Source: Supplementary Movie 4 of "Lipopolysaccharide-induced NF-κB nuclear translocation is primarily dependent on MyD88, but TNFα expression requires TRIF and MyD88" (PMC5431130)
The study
The authors use live single-cell imaging of immortalised mouse bone-marrow-derived macrophages to test a published mathematical model of how two adaptor proteins of the LPS receptor TLR4, MyD88 and TRIF, affect the transcription factor NF-κB. They compare wild-type cells with cells lacking TRIF, MyD88 or both.

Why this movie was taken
It shows the cells lacking TRIF (labelled TKO) after LPS (500 ng/mL in the matching figure), imaged from immediately after LPS was added. Green is EGFP fused to p65, a subunit of NF-κB, so it shows where p65 is in each cell; the authors measure its nuclear-to-cytoplasmic ratio. The cells also carry a TNFα promoter-driven mCherry reporter, which is not the channel labelled here. Single panel, confocal, one thin focal plane (0.96 µm), 40× objective with 2× zoom, one frame every 3 min for about 15 h; the printed clock runs from 0 to 897 min. No scale bar is visible in the first and last frames.

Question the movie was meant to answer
In macrophages without TRIF, does the distribution of p65 between cytoplasm and nucleus change after LPS, and if so when and in what pattern over time?

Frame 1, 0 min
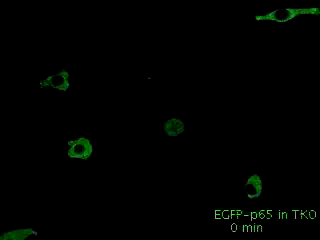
These macrophages hold NF-κB ready but locked out of the nucleus. In four of the six cells EGFP-p65 fills the cytoplasm around a dark nucleus, including the elongated, bipolar cell, so at the moment LPS arrives p65 is still almost entirely cytoplasmic. In resting cells generally, IκB proteins mask p65's nuclear import signal and carry out any that leaks in. The small round cell has dim, mottled p65 with no nuclear void; it is spherical, also in bright-field images of the same field, so it is probably in mitosis with its nuclear envelope already gone. The cell cut off by the field edge looks nearly uniform, probably because its nucleus lies outside the view or the thin section, so I would call neither activated.

From other work, LPS-bound TLR4 signals first from the plasma membrane through MyD88, then, once internalised, from endosomes through TRIF (PMC7904555). The MyD88 arm activates IKK within minutes; IKK triggers IκBα destruction and p65 enters the nucleus. The slower TRIF arm is thought to prolong the response. Nuclear p65 also switches on IκBα, which returns p65 to the cytoplasm, and TNFα, which can feed back on the cells.

With TRIF missing, only the MyD88 arm remains. The test is whether it alone drives p65 into these dark nuclei, how quickly and synchronously, and whether p65 stays, leaves or returns.

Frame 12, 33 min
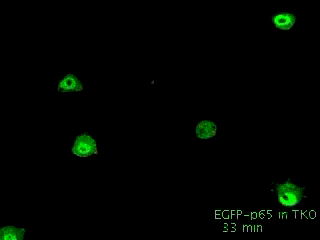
P65 has moved into the nuclei of five of the six cells, so without TRIF the remaining MyD88 arm appears enough to drive fast entry. Nuclei are still dark at 6 min. By 12 min p65 in two cells is nearly level between nucleus and cytoplasm, and by 18 min it is higher in the nucleus in most cells. The upper-left cell lags: its nucleus is still dark at 12 min and clearly enriched by about 24 to 27 min. This delay and rapid filling fit IKK destroying IκBα and unmasking p65's import signal, though neither step is visible. The small dark core left at 33 min is probably the nucleolus, which excludes p65, not an unfilled nucleus.

The edge cell, ambiguous at 0 min, now has a bright nucleus and has responded. The small round cell stays spherical with mottled, even p65, as expected of a cell held in mitosis without a nucleus to import into, so it cannot show a response.

The bipolar cell seems to lose its processes, but bright-field images of the same field show both still extended; they have only left the thin fluorescence section, so this is not retraction. No p65 exit is evident yet.

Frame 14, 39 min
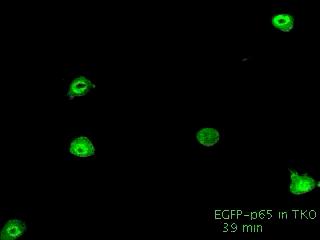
P65 stays in the nuclei of the same five cells, so the MyD88-driven response is holding near its first peak rather than already switching off. The upper-right and upper-left cells keep a bright nucleus around a p65-poor core, and the edge cell, now more fully in view, shows the same pattern, which strengthens the earlier call that it responded. Import probably still outpaces export because IKK keeps IκBα low. New IκBα must be transcribed, translated and imported before it can pull p65 out.

In the lower-left of the inner cells and the lower-right cell, the nuclear edge is less distinct by 39 min. That could be the start of exit, but a shift of the nucleus within the thin section is as likely, especially in the lower-right cell, which is moving and remodelling its ruffled protrusions.

The small round cell remains spherical and nearly uniform, with no resolvable nucleus, which still fits mitosis; its LPS response cannot be judged until nuclei reform.

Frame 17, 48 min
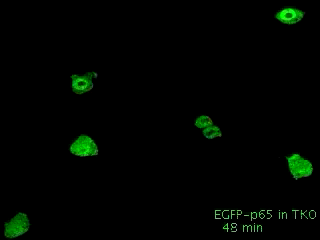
The small round cell is in mitosis, and it now divides: a cleavage constriction appears by 45 min and two touching daughters are distinct at 48 min. Nuclear envelope breakdown probably explains its even, nucleus-free p65 so far, since without that barrier p65 cannot be sorted by import. The dark patches, seen from 42 min and now in one daughter, are probably chromosomes excluding p65. Once their nuclei reform, the daughters may show whether they respond to LPS.

The upper-right and upper-left cells still hold p65 in the nucleus. In the other three responders, nuclear and cytoplasmic p65 look nearly level at 48 min. In the edge cell and the lower-left inner cell, contrast fades over successive frames, consistent with newly made IκBα beginning to export p65, though a focal shift remains possible. The lower-right cell is less convincing: its nucleus was clearly bright just 3 min earlier, while the cell was changing shape.

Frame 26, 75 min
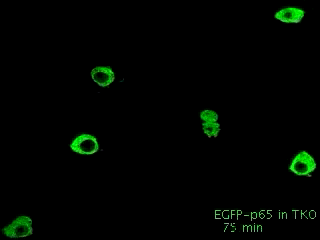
P65 is now leaving the nuclei, so the MyD88-driven response ends its first pulse without TRIF. The lower-left inner cell goes from nearly level at 57 min to a clearly dark nucleus by 66 min. The upper-left and lower-right cells follow, level at about 60 min and dark by 72 min. Such fast clearance fits newly made IκBα entering the nucleus and exporting p65, probably as IKK activity falls; neither is visible here. A focal shift cannot easily explain sharply outlined dark nuclei that persist in several cells.

Exit is less synchronous than entry. The upper-right cell loses its nuclear excess but is still near level at 75 min, with only its probable nucleolus dark. The edge cell has a darker patch by 72 to 75 min, suggesting partial exit. The lower-right nucleus was bright again at 54 min, so its level look at 48 min was not lasting exit.

The daughters stay touching, without clear nuclei, so their response remains unreadable.

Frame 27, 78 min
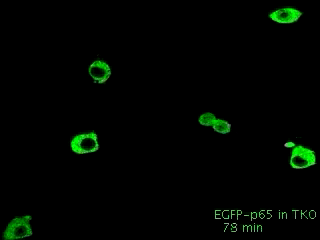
P65 stays out of the nuclei it has just left, so the end of the first pulse is holding and spreading to the slower cells. The upper-left, lower-left inner and lower-right cells keep sharply dark nuclei within bright cytoplasm, as expected if resynthesised IκBα is again retaining p65 there. The edge cell now shows a more distinct dark nuclear area, which strengthens the case for exit. The upper-right cell's darker centre also looks slightly broader, perhaps the start of net export, but one 3-min step cannot establish that.

The lower-right cell has a bright p65-containing body beside it. This is probably the tip of a protrusion whose connection lies outside the thin section, although a shed fragment is possible; either way it reflects cell-edge activity, not nuclear transport.

The daughters pivot around their contact and the ragged one becomes smoother. Neither concentrates p65 in a clear nucleus, so their LPS response is still unreadable.

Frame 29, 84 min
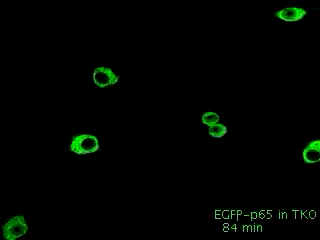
The upper-right cell, the slowest of the inner responders, is now clearing p65 too. By 84 min a dim nucleus outlined by brighter cytoplasm surrounds its darker core, which supports the net export only suspected at 78 min. The upper-left, lower-left inner and lower-right cells keep very dark nuclei, so no second entry has begun. The edge cell still shows only a modest dark patch.

The daughters become readable for the first time: both have darker interiors at 81 min that persist at 84 min, about 36 min after division. These are probably reformed nuclei that exclude p65, although a section through condensed chromatin could look similar. If so, p65 is mainly cytoplasmic there, but the daughters may have missed the pulse, responded weakly, or not yet responded.

The bright body beside the lower-right cell is gone by 81 min as that cell moves out of the field. Retraction of a protrusion fits, but loss from the focal plane is possible.

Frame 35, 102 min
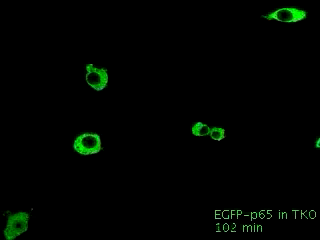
The first pulse is now over in every cell that can be read well. The upper-right cell, the slowest inner responder, completes export: its nucleus darkens from 87 min and is sharply outlined by 102 min. The lower-right cell keeps a dark nucleus until it crawls almost out of the field.

The daughters now have round, sharply bounded dark nuclei from about 87 to 90 min, which confirms that their nuclear envelopes have reformed and exclude p65. They show no visible p65 entry, probably because they were dividing during the early IKK peak, or because newly made IκBα already holds p65 back.

The edge cell keeps a dark nucleus around a still darker core, probably the nucleolus, until about 96 min, so it too exported its first load. By 99 to 102 min the nucleoplasm is filling again and only the core stays dark, an early sign that p65 is coming back.

In the lower-left inner cell, faint p65 seems to surround a darker nuclear core from about 96 min. This could be the start of re-entry, but it is too slight to separate from a focal shift.

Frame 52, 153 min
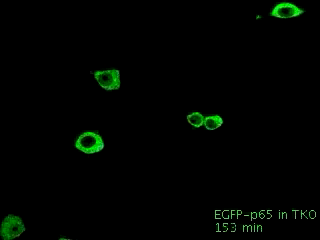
P65 re-enters the nucleus in several cells at about the same time, so without TRIF the response is not a single pulse. In the upper-left cell, p65 begins filling the dark nucleus by about 108 min, is nearly level with the cytoplasm at about 117 to 141 min around its probable nucleolus, and is leaving again by 153 min. The edge cell refills from about a third of the cytoplasmic level at 96 min to near level by 114 to 126 min, then slowly declines. The lower-left inner cell has a weaker, shorter return, peaking near 120 to 126 min at just over a third of the cytoplasmic level and largely cleared by 144 min.

No return reaches the first peak's clear nuclear excess. This fits damped IκBα feedback: residual IKK activity degrades the new IκBα, then resynthesis restores export. Secreted TNFα could also re-stimulate IKK; the movie cannot separate these.

The upper-right cell, last to export, stays excluded at 120 min and gains only a slight nuclear haze by 144 to 153 min, so it appears to run later than the others. The daughters show only faint, fluctuating nuclear p65.

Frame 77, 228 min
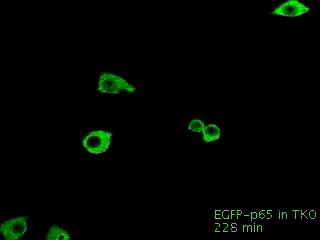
P65 keeps cycling without TRIF, and each cell now follows its own timing. In the upper-left cell, p65 finishes leaving the nucleus by 165 min, stays excluded at 177 min, then returns from about 192 min, peaking near 210 min at over half the cytoplasmic level before starting to fade. The lower-left inner cell returns earlier, at about 171 to 195 min, at least as strongly as last time, and has cleared by 216 min, so the two neighbours are out of phase. The upper-right cell's slight haze fades by 180 to 190 min, then p65 fills about a third of the way at 210 to 228 min, its second and larger return. The edge cell does the opposite, its nucleus darkening to about a quarter of the cytoplasmic level by 216 to 228 min.

Successive peaks are roughly 60 to 90 min apart. In other cells, IκBα feedback alone oscillates with a period near 90 min, set mainly by its delay rather than stimulus strength (PMC3694842). Residual IKK activity probably sustains the cycle here; autocrine TNFα could contribute.

A second cell enters at the lower-left edge from about 170 min. By 216 to 228 min its p65 is brighter in the nucleus, around a dark core, than in its cytoplasm, so not every late response is weak.

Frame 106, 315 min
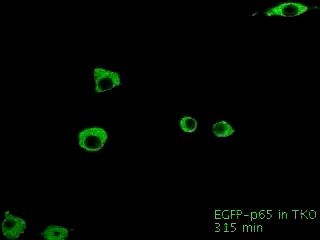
P65 still cycles, but its nuclear returns are weakening in the cells that cycled most clearly. In the upper-left cell p65 has left the nucleus by 243 min, comes back to only about a quarter of the cytoplasmic level around 280 to 300 min, and is excluded again at 315 min. That keeps its spacing of roughly 80 min while the amplitude drops. The lower-left inner cell makes one more faint return at about 249 to 261 min, then stays excluded. The upper-right cell ends its partial re-entry by 246 min and shows only a trace around 290 to 310 min. This fits damped feedback: residual IKK activity is probably falling below what is needed to outpace IκBα resynthesis.

The two lower-left edge cells differ. The first refills to near level by about 250 to 290 min and is emptying again by 312 min, so it also cycles. The second keeps p65 enriched in its nucleus until about 264 min and then declines to just below level around its dark core.

The daughters separate between 258 and 270 min, so any remaining bridge must be cut by then. One becomes less filled by 285 to 300 min while its sister becomes less sharply excluded, suggesting independent NF-κB timing, though rolling in the thin section could mimic this.

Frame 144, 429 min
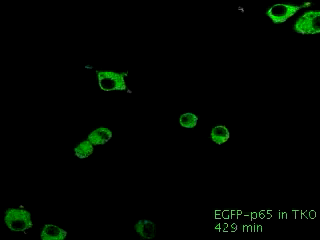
P65 stays mostly in the cytoplasm, so the MyD88-driven cycling is nearly quiet. The upper-right cell keeps a sharply dark nucleus throughout. The upper-left cell makes one more weak return, from about 354 min to a peak near 372 min at about a quarter of the cytoplasmic level, and clears by 408 min; this again comes some 80 to 90 min after its last. The first edge cell now excludes p65 sharply from about 324 min on, and the second follows by about 420 min. Falling IKK activity that rarely outpaces IκBα resynthesis would explain this.

The lower-left inner cell divides. Its nucleus still excludes p65 at 375 min, but p65 is even throughout the rounding cell just 3 min later, a furrow cuts it at 420 min and two daughters touch by 423 min. So sudden a levelling is probably nuclear envelope breakdown rather than LPS-driven import, and should not be counted as another pulse. Dark patches in one daughter are probably chromosomes. LPS has therefore not stopped this cell from cycling.

The earlier daughters vary between clear exclusion and partial filling; in one, p65 is excluded at 381 to 390 min and about half filled by 420 to 429 min. This could be re-entry, but rolling of these small round cells through the section is also plausible. A new cell crawls in beside the upper-right cell from about 400 min with an intermediate nucleus.

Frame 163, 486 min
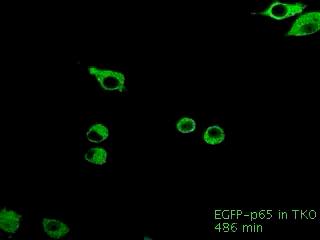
The new daughters rebuild nuclei that shut p65 out, which supports the earlier view that its even spread during division came from envelope breakdown, not an LPS pulse. Dark nuclei emerge by about 447 to 456 min and are sharply bounded in both by 468 min, with no p65-filled phase between. Their p65 is therefore probably bound by IκBα as soon as the nuclear barrier returns, much as in the first daughter pair. At 468 min the two nuclei sit facing the contact between the sisters, which narrows and shows a clear gap by 486 min; a thin bridge outside the section could still persist.

The upper-left and upper-right cells keep dark nuclei throughout, so IKK activity probably remains too low for visible re-entry. The older daughter that was half filled at 429 min empties partly by 456 to 468 min, and its sister excludes p65. The first edge cell keeps a sharply dark nucleus until about 444 min, after which the field edge cuts it. The second has a dark nucleus at 420 to 440 min, fills about halfway near 456 min and has partly cleared by 486 min, a weak return that its neighbours do not share.

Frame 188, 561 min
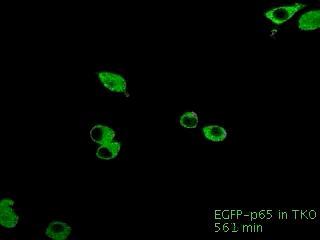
The upper-left cell may be letting p65 back into its nucleus after hours of exclusion, while most other cells still hold it out. Its nucleus stays sharply dark to 546 min, the dark area shrinks by 549 min, and by 561 min p65 is almost even around a small, faint core. Bright-field images of the same field show the cell body rounding up over the same minutes while its thin processes stay attached and its nucleus stays visible, so mitotic envelope breakdown is unlikely. Residual IKK activity or autocrine TNFα could have briefly outpaced IκBα resynthesis, but a body that rounds up also lifts its nucleus, which could then slip out of the thin section. Later frames must show whether the level state persists.

The upper-right cell keeps p65 out throughout, and the second lower-left edge cell reaches its sharpest exclusion at about 516 to 545 min, so there is no shared new pulse. The newer daughters also exclude p65, apart from a faint haze in one at 525 to 549 min. They regain contact by about 510 min and broaden it by 561 min, through re-adhesion or a surviving bridge. The older daughters mostly exclude p65 too.

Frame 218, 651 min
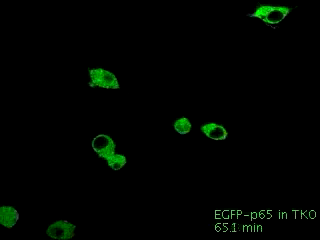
P65 now looks intermediate to nearly level in the upper-left cell's nucleus, while most readable cells still keep it out. Its nucleus is nearly even at 576 to 585 and 618 to 636 min and hazy around a small core in between, without nuclear excess. Some of this is probably not transport: the nucleus jumps from even at 585 min to a broad, hazy void at 588 min and back to even by 597 min, far faster than its first export, which took more than 10 min. The body is rounded up in bright-field images, so the thin section probably misses its nucleus at times. A partly filled nucleus is still likely, since the void is rarely dark when visible. In the companion reporter movie this cell's TNFα-promoter mCherry is at its brightest, so earlier NF-κB activity has probably reached this gene.

The upper-right cell and one newer daughter exclude p65 throughout. The other newer daughter looks even only at 606 min and shows a sharp dark nucleus again soon after, so the section probably missed its nucleus. These sisters show a gap at 606 and 636 min and rejoin by 651 min, which favours re-adhesion over a surviving bridge.

One older daughter goes from sharp exclusion at 576 to 606 min to nearly even by 636 to 654 min while its sister stays excluded. Independent re-entry is possible, but it is a rounded ball at that time, which favours a section missing the nucleus.

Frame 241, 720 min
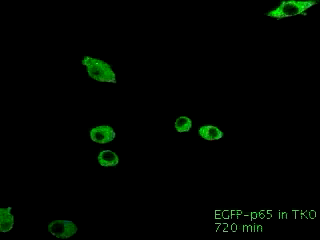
P65 remains mostly excluded from nuclei, so the MyD88-only cells show no new shared pulse. The upper-left cell is still the exception: its nucleus is moderately dark at 675 to 684 min, nearly even at 696 min, and close to even again at 720 min. p65 never exceeds the cytoplasmic level there, which fits weak residual IKK activity nearly balanced by IκBα-driven export, although part of the fluctuation may come from this moving cell's position in the section.

The round older daughter, nearly even at 651 min, has a sharp dark nucleus by 675 min, looks even at 708 min and shows a dark area again at 720 min. Such rapid switching favours rolling through the thin section over the independent re-entry I considered. Several other cells have smaller dark areas at 720 min, but one frame cannot distinguish import from a focal shift.

The newer daughters touch and part repeatedly, ending well separated, which supports re-adhesion between independent cells.

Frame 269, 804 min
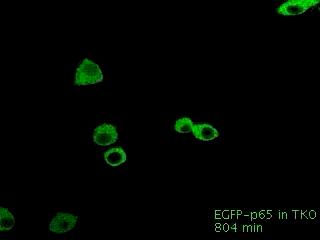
The upper-left cell pushes p65 back out of its nucleus, ending hours at an intermediate level. Its nucleus is nearly even at 747 min, distinctly dark by 762 to 777 min, then fills slightly again by 804 min. Because a broad, outlined nucleus stays in view as it brightens, this later step looks more like changing transport than a missed nucleus. IκBα-driven export probably gained on weak residual IKK activity and then lost some ground, a small, damped version of the early cycle.

The upper newer daughter does the reverse. Its nucleus is dark at 735 to 750 min, hazy from about 762 min, nearly even at 780 to 789 min and about half filled at 792 to 804 min. The even frames could be a section missing the nucleus, but a broad nucleus with intermediate p65 is outlined before and after them, so a partial re-entry is likely. Its sister gains only a slight haze near 760 to 768 min and otherwise keeps sharp exclusion.

The second lower-left edge cell excludes p65 sharply at about 730 to 780 min and the older daughters mainly exclude it. The upper-right cell's nucleus lightens a little, from about 780 min, without filling. These small returns differ in timing, so no strong shared pulse appears. The older daughters also touch, part and touch again, which fits re-adhesion.

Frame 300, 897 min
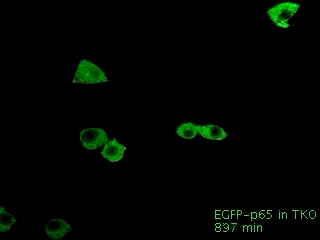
The movie ends with p65 mostly cytoplasmic, apart from weak, partial returns. In the upper-left cell the broad, outlined nucleus is moderately dark at 819 min, hazy at 834 min and nearly level with the cytoplasm by 852 min, staying so to 897 min. Residual IKK activity may again be matching IκBα-driven export, but bright-field images show a tall, rounded body with its nucleus still present, so the section may instead be passing below the nucleus.

Several other cells let in some p65 at about 820 to 850 min: the lower newer daughter and the second lower-left edge cell fill to somewhat over a third of the cytoplasmic level, and both clear again by about 865 to 876 min. The upper-right cell's nucleus is also lighter then, although single even frames as its body rounds up are probably missed nuclei. The upper newer daughter meanwhile loses its haze and excludes p65 from about 834 min, which argues against a field-wide focus change. The lower newer daughter begins to fill once more at 885 to 897 min; the even frame at 882 min probably missed its nucleus. The older daughters mainly exclude p65.

Without TRIF, then, these cells show a fast, shared first pulse, followed by repeated, smaller returns that lose amplitude over about 6 h and then recur weakly and cell by cell.

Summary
Macrophages hold p65 in the cytoplasm, in general by binding it to IκB; LPS signalling through IKK destroys IκB and lets p65 into the nucleus. Here TRIF is missing, so MyD88 is the main known TLR4 adaptor left. At 0 min, p65 surrounds dark nuclei in four of six cells. It levels across the nuclear envelope from about 12 min and is enriched in five nuclei by about 33 min. It leaves at about 60–75 min in four cells and by 102 min in a slower one, probably because p65 switches on new IκBα. Smaller returns follow: the upper-left cell peaks near 130, 210, 285 and 372 min, the lower-left inner cell near 120, 180 and 252 min, the upper-right cell near 150 and 216 min, and an edge cell near 120 and 285 min. A second edge cell, arriving later, shows nuclear-enriched p65 at about 216–264 min. After about 320 min p65 is mostly excluded, with weak, brief returns in single cells and one cell that looks near level for long periods from 561 min. Two cells divide, and both daughter pairs rebuild nuclei that exclude p65.

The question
Yes: without TRIF, p65 moves into the nucleus after LPS, quickly and nearly together (12–33 min), then leaves by about 60–102 min. In the cells followed from the start, smaller returns come roughly every 60–90 min, losing amplitude and drifting apart, so the pattern is one strong shared pulse and then damped, cell-specific oscillation. Exclusion at 0 min, enrichment at 33 min and renewed exclusion at 75–102 min answer the first part clearly. The later pattern rests on few cells; one responder leaves the field, the edge cells are partly cut off, and the thin section can miss a nucleus when a body rounds up. The movie shows neither IKK nor IκBα. In the companion movie of cells lacking both adaptors p65 shows no such shared entry, which supports MyD88 as the driver here; what TRIF normally adds needs measured comparison with the wild-type movie.

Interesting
1. A cell already rounded for mitosis at 0 min and dividing at 45–48 min shows no clear p65 pulse; its daughters exclude p65 once nuclei are readable (about 87–90 min). Mitosis may let cells miss the early response, or IκBα may already hold p65. Moderate confidence, from one division. Test: add LPS to cells with cell-cycle and IκBα reporters, imaged in full z-stacks.

2. The upper-left cell peaks about every 80 min, five times, while amplitude falls to about a quarter of the cytoplasmic level. In other cells, IκBα feedback alone gives a period near 90 min that hardly depends on stimulus strength (PMC3694842), so falling IKK activity could shrink the pulses without changing their spacing. Moderate confidence, from one very clear cell. Test: vary LPS dose or inhibit IKK part-way in many cells, and measure period and amplitude separately.

3. The upper-left cell looks near level for long periods after 561 min, while its TNFα-promoter mCherry, in the companion reporter movie, rises from about 330 min and is highest at about 510–720 min. Weak IKK activity or autocrine TNFα might balance export. Low confidence, because its body rounds up then and its nucleus jumps between even and dark within 3 min. Test: z-stacks with a nuclear marker, plus late TNF blockade or IKK inhibition.

